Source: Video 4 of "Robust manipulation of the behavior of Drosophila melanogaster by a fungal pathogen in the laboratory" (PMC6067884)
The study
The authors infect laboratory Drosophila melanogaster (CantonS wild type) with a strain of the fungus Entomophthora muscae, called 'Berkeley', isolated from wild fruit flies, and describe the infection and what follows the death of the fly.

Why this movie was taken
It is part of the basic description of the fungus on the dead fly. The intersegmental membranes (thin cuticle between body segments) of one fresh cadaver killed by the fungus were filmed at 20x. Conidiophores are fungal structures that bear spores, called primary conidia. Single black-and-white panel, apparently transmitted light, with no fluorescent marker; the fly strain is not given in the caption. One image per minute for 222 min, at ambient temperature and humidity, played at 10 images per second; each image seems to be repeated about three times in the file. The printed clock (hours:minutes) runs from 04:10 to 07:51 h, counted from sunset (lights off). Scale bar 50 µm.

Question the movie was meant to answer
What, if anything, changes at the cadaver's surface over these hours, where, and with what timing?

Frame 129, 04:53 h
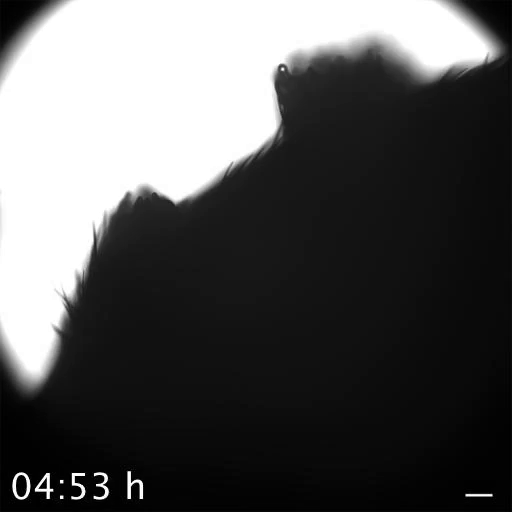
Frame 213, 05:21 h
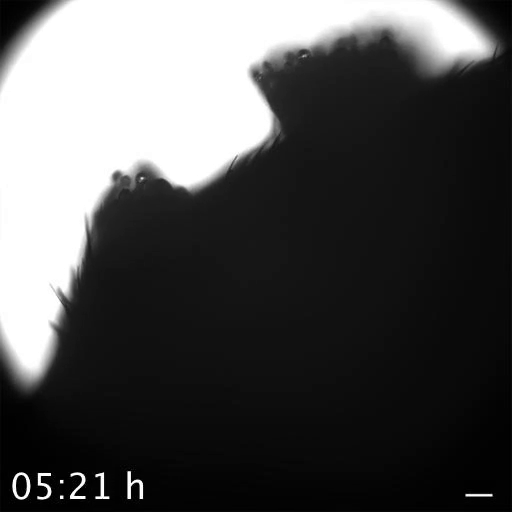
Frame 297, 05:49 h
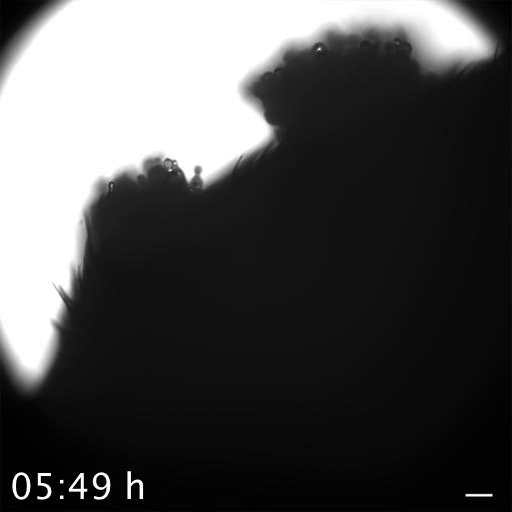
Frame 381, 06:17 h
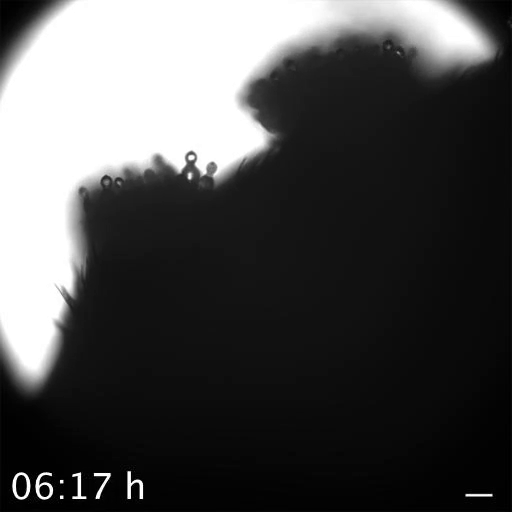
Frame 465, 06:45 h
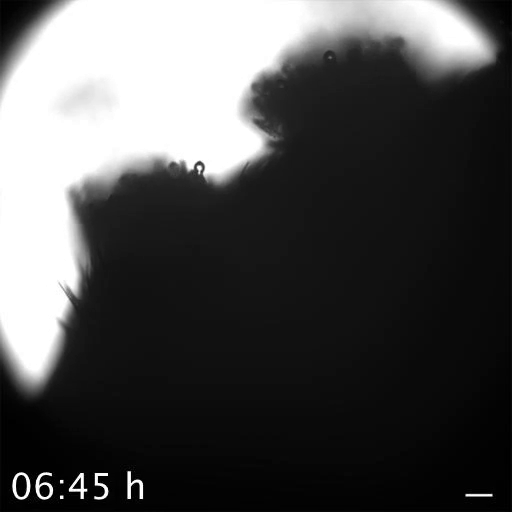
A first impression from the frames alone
Neighbouring conidia of different final size are lost after nearly the same time, suggesting a timer rather than a size threshold. Seen: the two cells bud within about 2 min of each other (about 05:41 and 05:43) and are lost within about 4 min of each other (06:18 and 06:22). One head fills to 22-23 µm with a bright clear interior. The other reaches only about 18 µm and stays grey and textured. Both last 37-39 min. Inference: release may be set by elapsed time since budding (septum and wall maturation) rather than by reaching a full volume. The smaller loss could instead be an abortive collapse, which would make the match a coincidence. The background describes no such rule.

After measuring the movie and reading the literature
Fungal spores leave about 38 minutes after budding
On one fly killed by a fungus, 14 of the 15 spores timed by eye vanished about 35-40 minutes after they began to bud, but they were also nearly all the same size, so the movie cannot tell whether a timer, a full size or built-up pressure sets off the launch.

Tests first. A timer needs spores that differ clearly in size or filling rate yet leave at the same age, and proof that they are fired. Neither exists here: sizes hardly vary, and one image per minute cannot show a launch. Only one cadaver was filmed, and none of the three other movies opened follows primary spores from bud to launch.

The first reader saw two neighbouring spores bud together, reach different sizes and leave after nearly the same time. The timing holds. The grey stalked cell buds at frames 271-273 and is gone at 385; the clear-headed one buds at 277-279 and is gone at 397: about 37.5 and 40 min. Both losses are the largest local change in their windows.

The size gap depends on the ruler. The grey head is pale, and a dark threshold trims it: 18.8 um at one cut-off, 21.6 at another. At local half-contrast the heads are 20.8 and 23.4 um, but a second fit gave 17.6-19.3 um for the grey one. I favour a modest gap of 11-13%; a larger one is not excluded. The grey head is steady until its last image, then disappears with its conidiophore body. Discharge fits, but the paper notes that some conidia never launch.

The pair is not special. Of 15 cells timed by eye, 14 last 35.5-40.2 min (median 38) and one 28.7. Against a tight rule, one small ring sank away after about 8 min, and at least five heads with shorter visible spans were set aside because their start seemed hidden. That choice was not blind and may narrow the spread.

Ten measured final diameters are 22.4 +/- 1.0 um; size and lifetime are uncorrelated (rho 0.26, p 0.48), with little power. Two cells with usable growth curves reach about 21.5 um by 23 min and add little after; G is lost at 38 min, H is still present at the end. This speaks against release at the instant of filling, but a delay after filling is what the review describes: septum closes, pressure builds, conidium is shot. Time since budding, time since filling and pressure predict the same data.

What is left as new is a number for this cadaver, longer than the paper's 'several minutes'. My searches found no per-spore interval, but the water-cannon paper could not be read. Blind tracking in more cadavers, with filling slowed or at two temperatures, would separate the rules.

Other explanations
1) Release by elapsed time, independent of size (the reader's). Needs cells that differ clearly in size or filling rate with equal lifetimes; only B and C differ, by about 11-13% on my best estimate. For: the interval and the plateau. Against: U10 and the left-out short spans, if real. About 20%.
2) Release the moment a full size is reached. Against: G and H sit near final size for about 12-15 min (2 cells). About 10%; a size trigger followed by a delay stays open.
3) C aborted rather than fired. For: paler, granular head, possibly as small as 18 um; the paper says some conidia are never launched; the small ring sank away without an evident launch. Against: C is steady to frame 381, then gone with its body in one image. About 20%.
4) Heads swept, jolted or moved out of focus. For: G and J go in the same image (621); U10's change at 633 may be displacement. Against: most losses fall in different images and leave neighbours in place. About 10% for any one cell.
5) Selection: cells with short visible spans were set aside as 'start hidden', which would narrow the spread. Not excluded.
These overlap and do not sum to 100%.

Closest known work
Nearest: PMC8588673 (Entomophthora review, opened): the conidium fills, the septum closes once mature, pressure builds, the conidium is ejected. Same kind of sequence; no minutes per conidium in the passages read. Left as new: only the number, about 38 min bud to loss with a hold near final size in two cells, on one cadaver. PMC6067884 (source, opened): same movie, fill then eject, no interval. PMC6530823 (Pandora, opened): population discharge over hours. PMC9409958 (Conidiobolus, opened): discharge types, no timing found. De Ruiter et al. 2019 (water cannon; cited in the review) was not returned by two searches and not read, nor were the older ultrastructure papers.

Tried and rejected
Gradient-based automatic radius locked onto inner bright spots; dropped. Fixed-threshold width depends on the threshold and fails for Hp. The half-contrast fit of a check fails for L2 and gives 26.4 um for R5 (overlap). The a check version gives scattered values for C (13.5-20.0 um, falling and rising), so C's growth curve is not used; its late values disagree with a check and are reported. Local-change peaks agree with the eye-read loss for 11 cells (B, C, D, E, G, Hp, R2, R3, R5, U9, U10); for A the top peak is 357 with 351 almost equal; unusable for L2 and J; not run for L1, I and F. Not run: blind second reading of bud times, and a test of whether losses are launches (impossible at 1 image/min).

